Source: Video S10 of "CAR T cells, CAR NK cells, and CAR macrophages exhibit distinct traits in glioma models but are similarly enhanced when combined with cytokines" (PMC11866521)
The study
The authors compare mouse and human T cells, natural killer cells and macrophages, each given the same chimeric antigen receptor (CAR) by mRNA electroporation, in glioma models. The CAR is based on the receptor NKG2D, which binds several cancer-associated ligands, and carries a CD3ζ signalling domain.

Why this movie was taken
It is one of a set of live co-cultures with mouse immune cells. Here, mouse bone marrow-derived macrophages transfected with CAR mRNA plus ZsGreen mRNA (green) are seeded at the same time as mouse GL-261 glioma cells expressing tdTomato (red), in a 96-well plate, with 10,000 glioma cells and two immune cells per glioma cell. Companion movies show mock-transfected macrophages, macrophages with a control CAR lacking CD3ζ, and glioma cells alone. Single panel, widefield-style fluorescence from a MuviCyte live-cell imager, one picture every 10 min; the printed clock runs from 00:20 to 34:20 h. Scale bar 100 µm.

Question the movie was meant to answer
How do the glioma cells and the CAR macrophages behave over time when cultured together, and does the area covered by glioma cells change?

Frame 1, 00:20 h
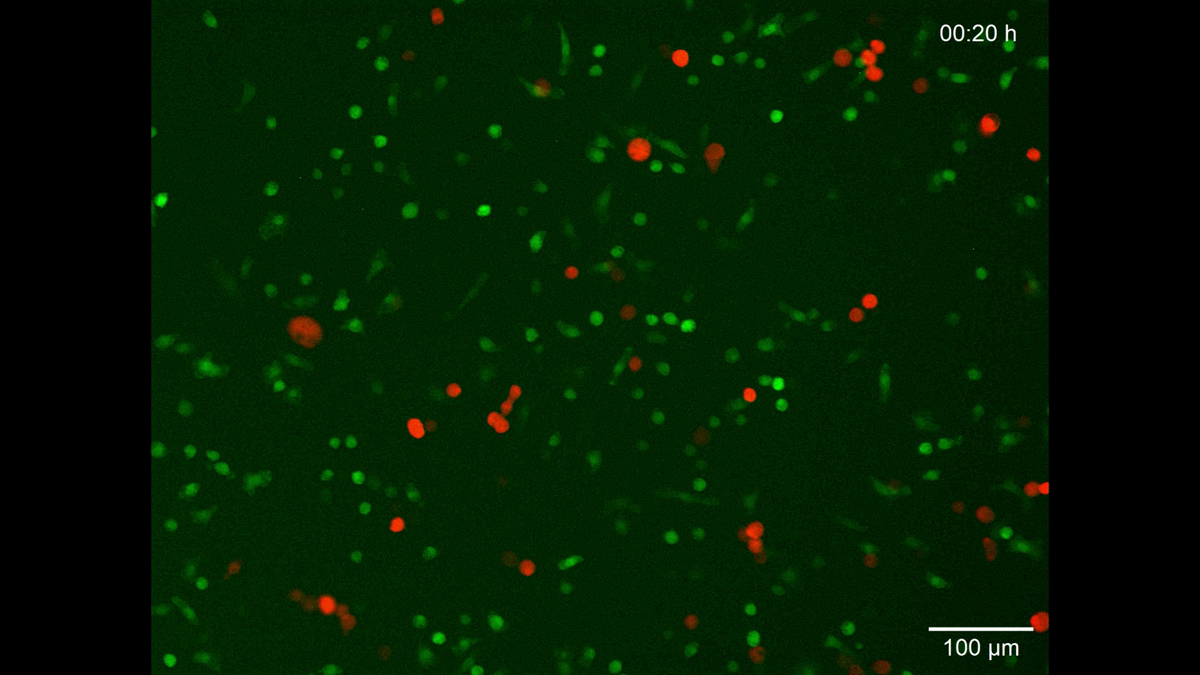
Two cell populations share this well: mouse macrophages translating electroporated mRNAs and GL-261 glioma cells marked by tdTomato. The CAR's NKG2D portion should recognise stress-induced ligands, such as RAE-1 family proteins, on the glioma surface. In other macrophages, a CD3ζ CAR triggers engulfment of target-coated beads, probably by recruiting Syk (PMC6008046). ZsGreen reports that a cell took up and translated mRNA, but it does not measure surface CAR. The CAR is also transient, since its mRNA is not replaced as it decays. The experiment sets macrophage contact, engulfment and killing against tumour cells that can spread and divide.

At 20 minutes the culture is still settling. Nearly all glioma cells are round, singly or in small clumps, as expected of freshly detached cells that have not built adhesions, so roundness is not yet evidence of damage. Most are about 15 µm across, but one giant cell measures about 31 µm and another about 24 µm, possibly polyploid or fused. Macrophages outnumber them and are further along: many are round, but others are already spindle-shaped or spread. Their uneven ZsGreen probably reflects variable mRNA uptake, with spreading and focus also affecting brightness. A few macrophages lie beside glioma cells, but random seeding could explain this, and no engulfment is clear.

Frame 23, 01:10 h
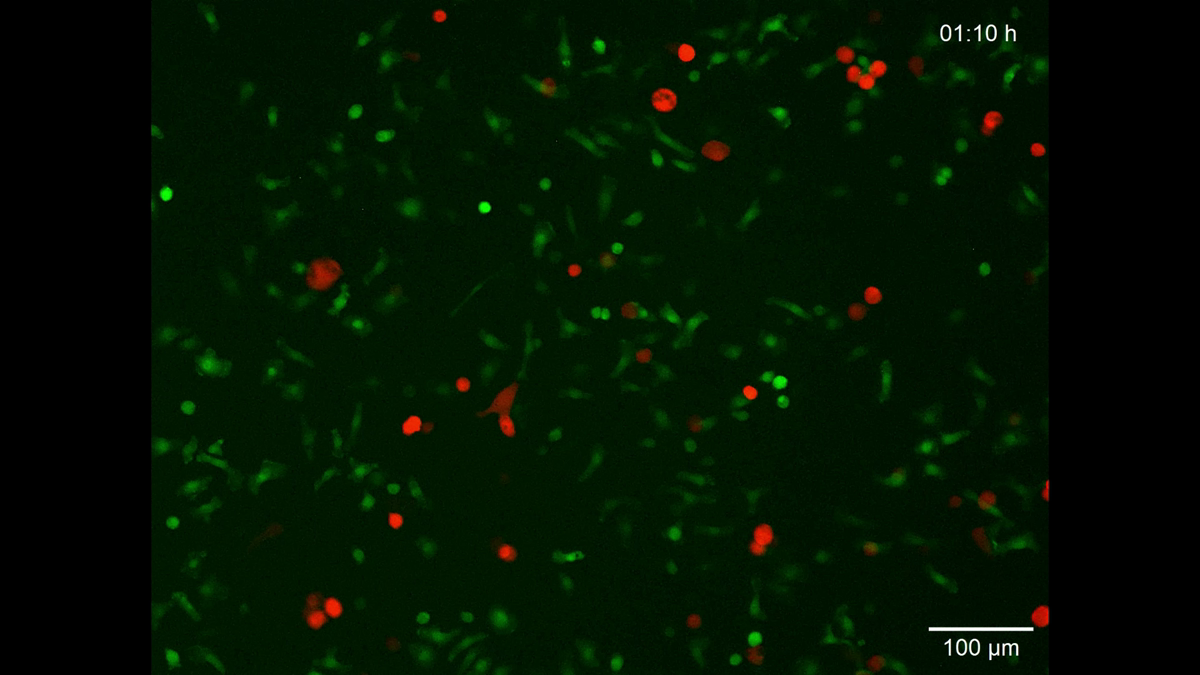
The macrophages are winning the race to attach. Over these 50 minutes, many that were round flatten into spindle or polarised shapes, probably through integrin adhesion and actin-driven protrusion. Their ZsGreen often looks dimmer as they spread, most simply because the same protein lies in a thinner cell; the few still compact stay bright. This happens across the field, including far from glioma cells, so it reflects settling rather than a CAR response.

Most glioma cells remain round, but a few start to adhere. The clearest is a beaded cluster that pulls out processes by 00:40 and then broadens into a flat, angular body with a smaller cell beside it. Two very large round glioma cells shift by roughly 50 µm, probably drifting while loosely attached, since neither forms a leading edge.

Some dim glioma cells overlap ZsGreen, but widefield imaging cannot separate contact or uptake from stacking. I see no clear killing or engulfment.

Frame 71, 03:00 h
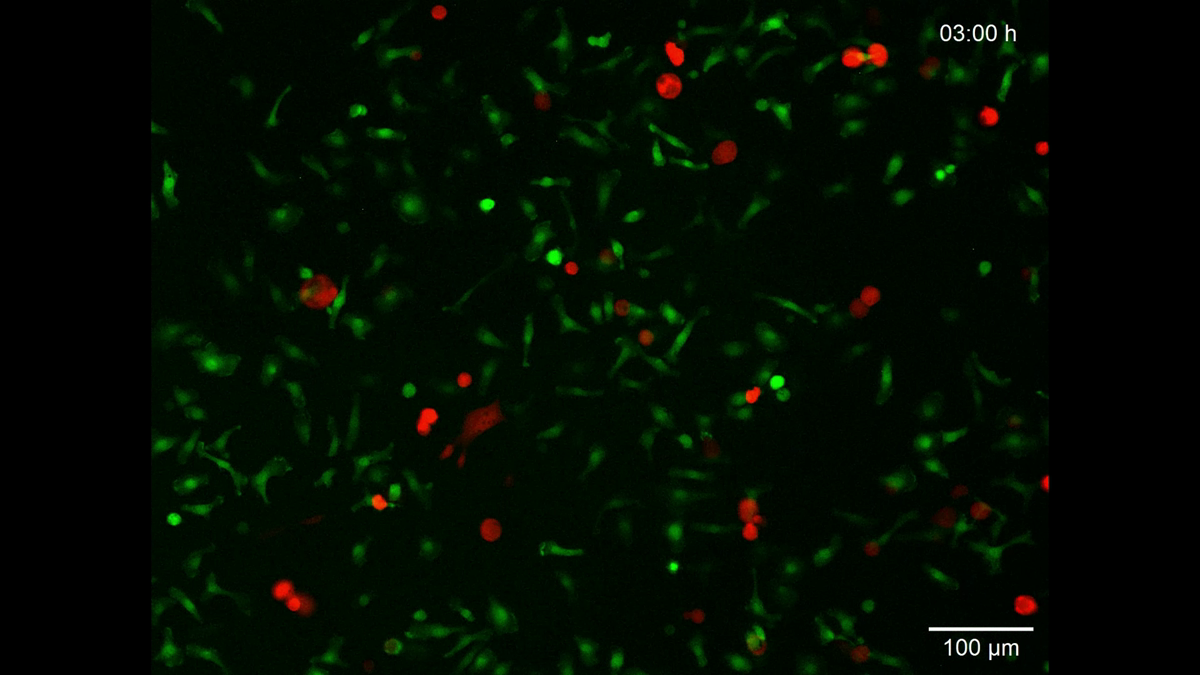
The macrophages have moved from settling to searching, and one begins to engulf. Near the lower edge, a macrophage reaches a small, dim, round tdTomato body of about 12 µm between 02:10 and 02:20, and by 02:30 its ZsGreen forms a complete rim around it. The body lay alone before, so this looks like a phagocytic cup closing rather than chance stacking. Its dimness leaves open that it was already damaged, in which case the meal may be clearance of a dying cell rather than CAR-driven attack.

Most other macrophages are now elongated, often with a broad front and a thin tail, consistent with actin-driven crawling. Their ZsGreen rises above background, which fits continued translation of the mRNA, although spreading and focus also contribute.

More macrophages now meet glioma cells. One round glioma cell stays beside a small macrophage group, and a macrophage process reaches it from about 02:20. Macrophages also overlap or border the giant glioma cell, and one lies within the cluster that has packed into two bodies. NKG2D binding could stabilise such contacts, but chance encounters would look similar.

The adherent glioma cell flattens further and dims, and its smaller companion gives way to narrow extensions. Most others remain round, and one becomes a larger, dimmer disc, through swelling or early flattening. I see no definite killing.

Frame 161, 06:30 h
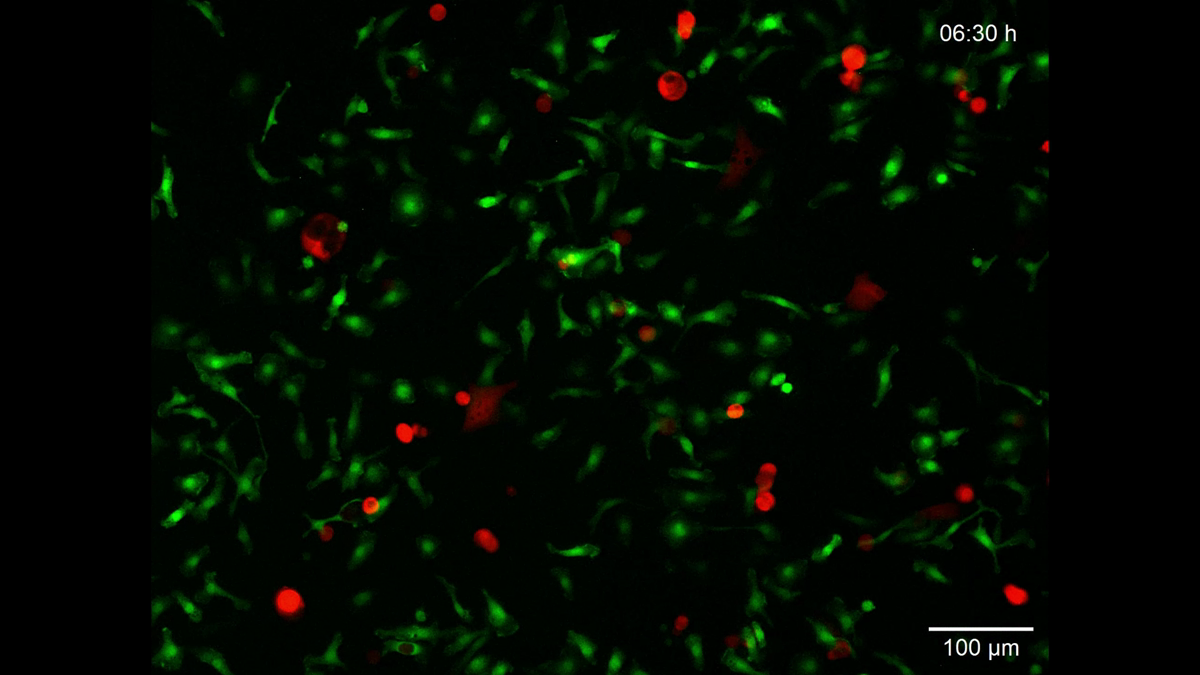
Both sides of the contest are now visible: some glioma cells build adhesions while one macrophage completes an engulfment. Near the lower edge, the wrapped tdTomato body partly emerges at 03:50, is enclosed again by 04:00, and from 04:40 lies as an oval inside a sharp ZsGreen rim within an elongating macrophage, displacing its cytoplasm as a phagosome would. Its area and signal begin to fall after about 06:00, which fits early digestion.

Besides the first flat cell, now broad and four-cornered without its trailing extensions, an upper round cell becomes angular and dim by 05:50, and a close pair that merges into one body follows by 06:10. Macrophages lie close to both, so contact has not prevented spreading.

Centrally, a small tdTomato body meets a bright macrophage by 03:40 and then slides around it, alternately covered and emerging at its edge. That fits surface contact or stacking better than engulfment. Another macrophage extends a long process and forms loops beside two glioma cells, perhaps CAR-triggered actin remodelling.

The giant cell develops a dark hollow after macrophage overlap, possibly a vacuole. One isolated round cell contracts and becomes bilobed; death and division both remain possible. Most glioma cells persist.

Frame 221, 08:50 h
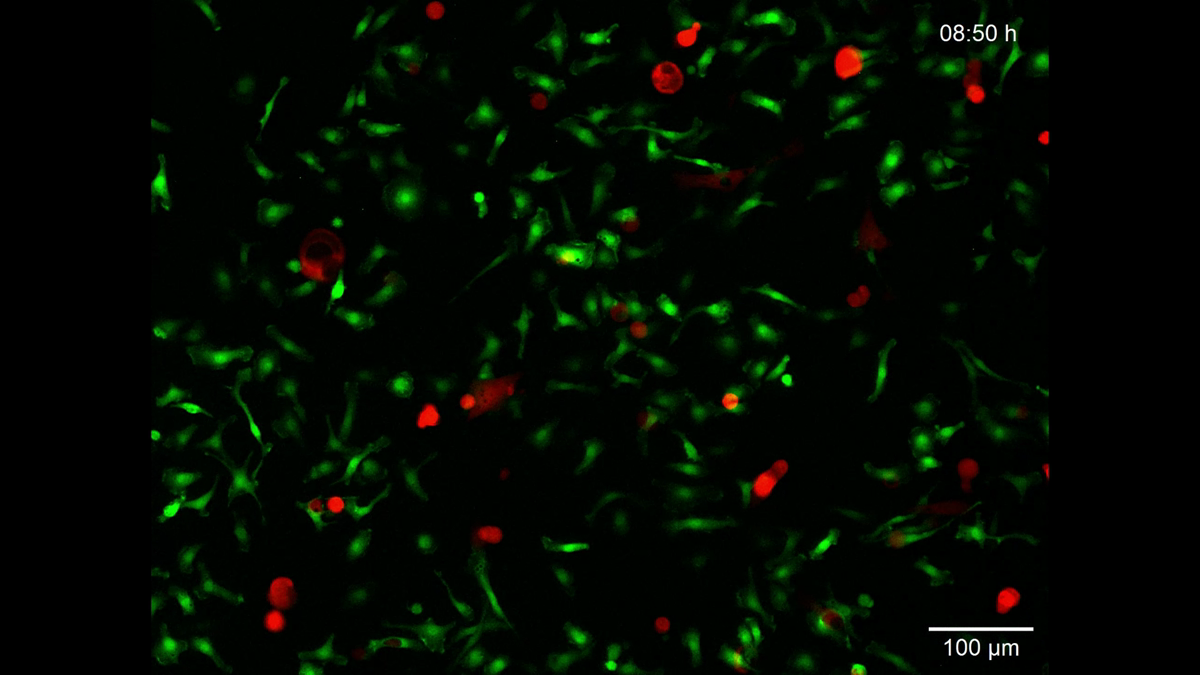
Adherent glioma cells have begun to polarise and move, while macrophages digest one tdTomato body and hold other cells in place. Inside the macrophage near the lower edge the enclosed body keeps its ZsGreen rim and shrinks further, its tdTomato signal falling slightly overall, as expected in a maturing phagosome.

The upper flat cell stretches into a long spindle, and the four-cornered one narrows. A third elongates and shifts about 50 µm, leaving behind a compact two-lobed body; this could be a separating neighbour, a daughter or a detached piece. At the lower left, a large compact body bulges, elongates by 07:20 and compacts again, then resolves into two unequal bodies by 08:30. Several round cells had clustered there since the start, so regrouping within a loose clump is more likely than division.

The looping macrophage keeps contact with its two glioma cells. The dimmer one flattens and briefly extends past it around 08:00, then retracts, and the pair ends up tightly packed between macrophage processes. That looks like capture under tension rather than engulfment. The central tdTomato body still shifts around its macrophage and emerges at the edge by 07:20, so it is probably attached rather than inside. In the giant cell the hollow enlarges until cytoplasm forms a rim, probably vacuolar swelling. Most compact glioma cells survive, with no obvious net spreading.

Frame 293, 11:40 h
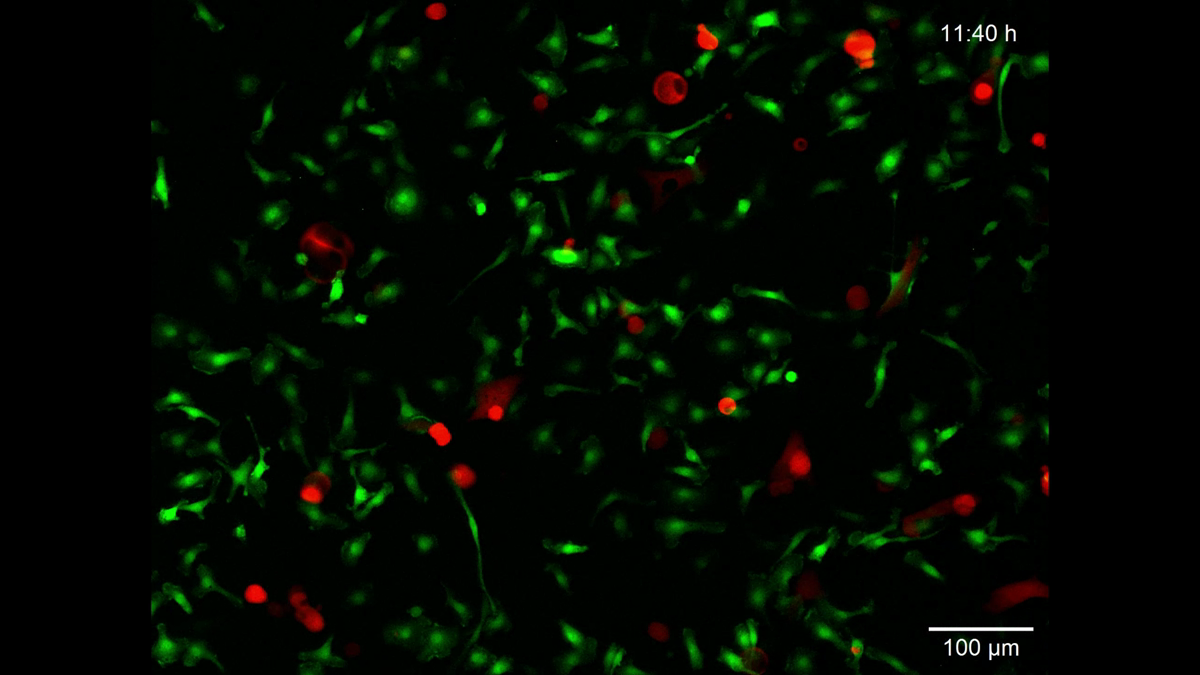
One macrophage finishes digesting its meal, while glioma cells elsewhere adhere and crawl despite contact. Near the lower edge, the enclosed tdTomato body shrinks to a dot by 10:00 and is undetectable by 11:20, as its macrophage spreads flat and stays healthy. A similarly dim neighbour stays visible, so bleaching or focus cannot explain the loss. This is clear engulfment and breakdown, although whether the body was alive when taken is unknown.

A compact two-lobed cell flattens into an angular body by 11:10, and another round cell stretches out by 11:40. The motile triangular cell becomes a thin spindle with a macrophage aligned tightly along it, yet remains intact.

Another macrophage reaches a round glioma cell at about 09:00 and draws out to more than 100 µm, its front on the cell, which shifts about 60 µm. The macrophage's front at first extends past the cell, so pulling through a firm adhesion, perhaps NKG2D-stabilised, is likely. The pair held by the looping macrophage rotates and survives as that hold loosens.

At the lower left, two bodies combine by 09:20, become lobed by 10:10, then separate into several, most simply a loose clump regrouping.

A strand now crosses the giant cell's hollow, consistent with multiple vacuoles or folding. The central macrophage compacts, leaving tdTomato at its edge, consistent with surface contact.

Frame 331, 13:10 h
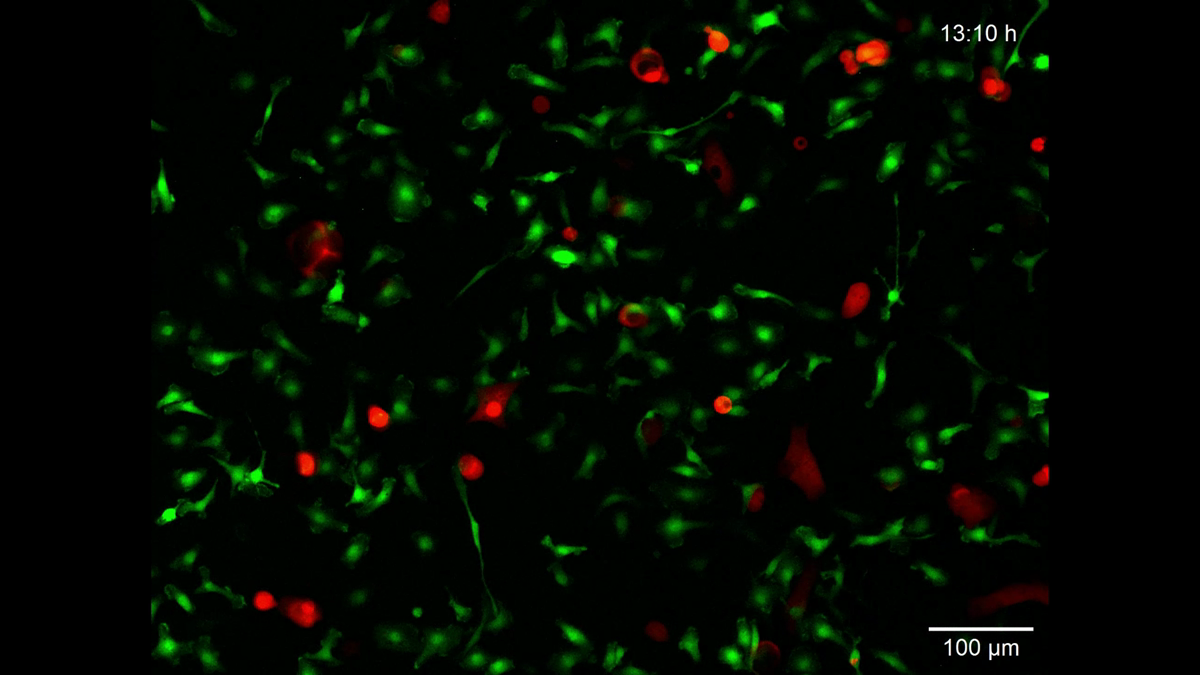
The glioma cells are losing spread shape as often as they gain it, yet most survive. The thin spindle with a macrophage along it retracts within ten minutes into a compact body, which then joins its round neighbour by 12:20 and forms one larger oval. Such fast recoil suggests adhesion failure under contractile tension, perhaps helped by macrophage pulling; close stacking or fusion could explain the merger. The elongated cell near the right edge also shortens. The pair held by the looping macrophage compacts into one body and shifts only about 30 µm, so that grip was reversible. A nearby round cell, touched by a different macrophage from 11:40, shifts about 50 µm between 12:20 and 12:50 as they overlap, which could be dragging, though it stays intact.

Others still crawl or flatten: the upper flat cell narrows and moves about 45 µm, while another loses its round companion as a small tdTomato body appears beside a nearby macrophage.

The giant cell's hollow partly collapses, while a smaller central cell becomes a ring around ZsGreen, through vacuolation or macrophage overlap.

The lower-left pieces gather into one body again, as a loose clump would. The central tdTomato spot now sits outside its macrophage, ending about eight hours of contact without engulfment.

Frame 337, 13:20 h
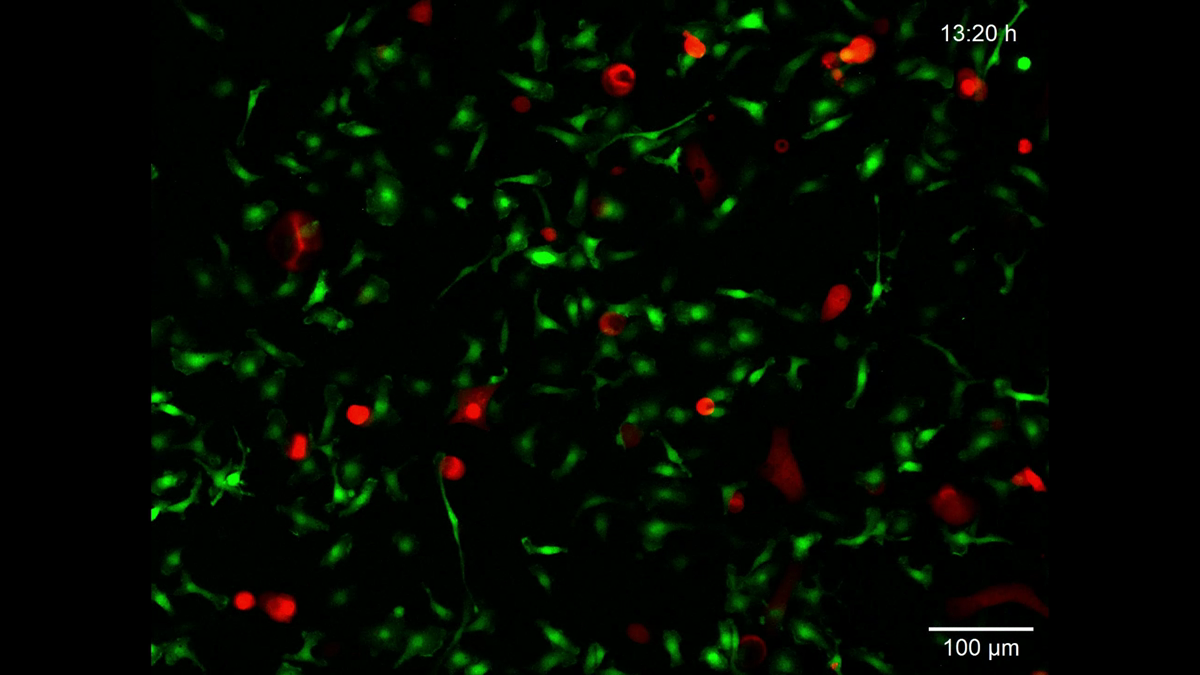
Little changes in ten minutes: the glioma cells neither spread nor die in any clear way. Almost every cell shifts together by about 20 µm, a stage jump rather than migration, which also brings cells into view at the right edge.

The giant cell regains a rounder outline, with a bright strand dividing two dark hollows and a macrophage still overlapping its upper side. This corrects my reading of partial collapse: a strand of cytoplasm between large vacuoles that deform and reinflate is more likely, though rotation or a focus change could contribute. The smaller central ring fills into a nearly complete disc as the overlapping ZsGreen fades, favouring a macrophage passing over it rather than a stable vacuole.

Near the upper edge, a vacuolated cell also rounds up, and a compact one pushes out a blunt knob, possibly a bleb. The stretched macrophage keeps its tip on an intact round glioma cell, so sustained contact still has not led to visible engulfment.

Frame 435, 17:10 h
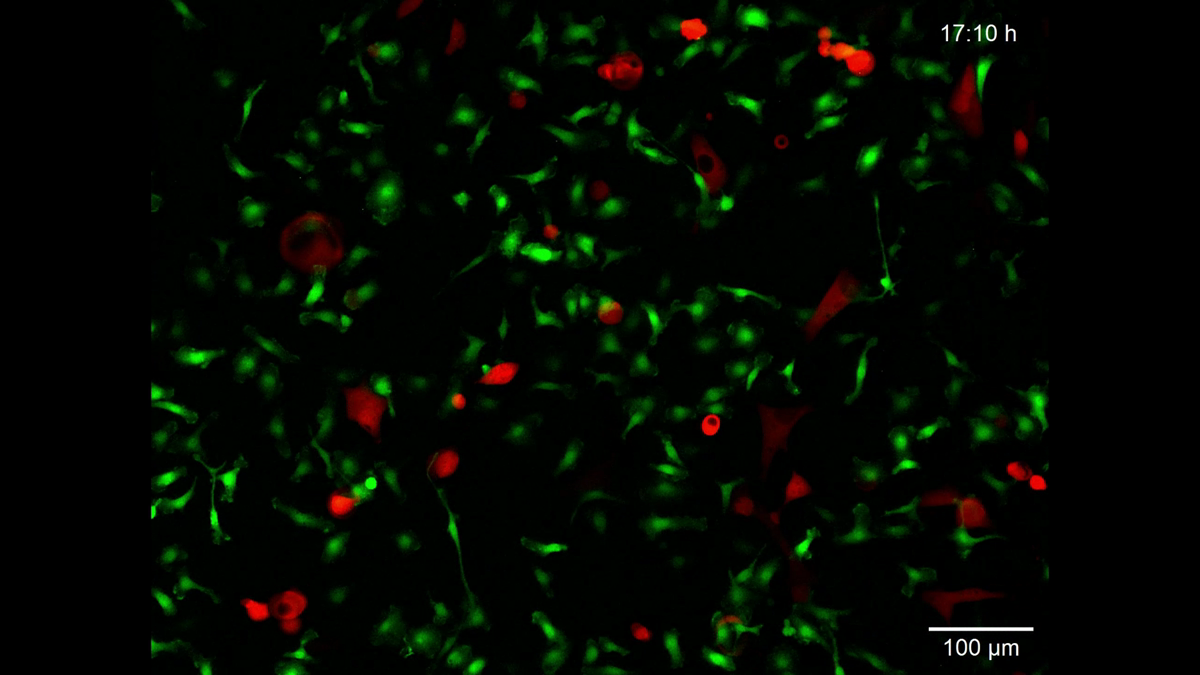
The glioma cells are still gaining ground by adhesion, even ones that stayed compact for over 13 hours. One in the left half first pushes out blunt knobs, then flattens between 15:10 and 16:30 into an angular body with a macrophage at its corner. Near the upper right, another becomes triangular alongside a macrophage. A flat cell stretches away from a small round body, narrows, then by 16:30 breaks free and shortens. A macrophage stays at its front end, so this could be pulling, or adhesion release during migration.

The large flat cell right of centre extends a lobe that by 15:10 is a separate compact body; division, fission or a parting neighbour could explain it.

Vacuolation involves several cells: a round one acquires a sharp dark hollow, and the giant cell's strand becomes Y-shaped before giving way to a rim, supporting multiple shifting vacuoles. This suggests stress, but is not specific to the CAR. The stretched macrophage still holds an intact glioma cell, and I see no definite killing.

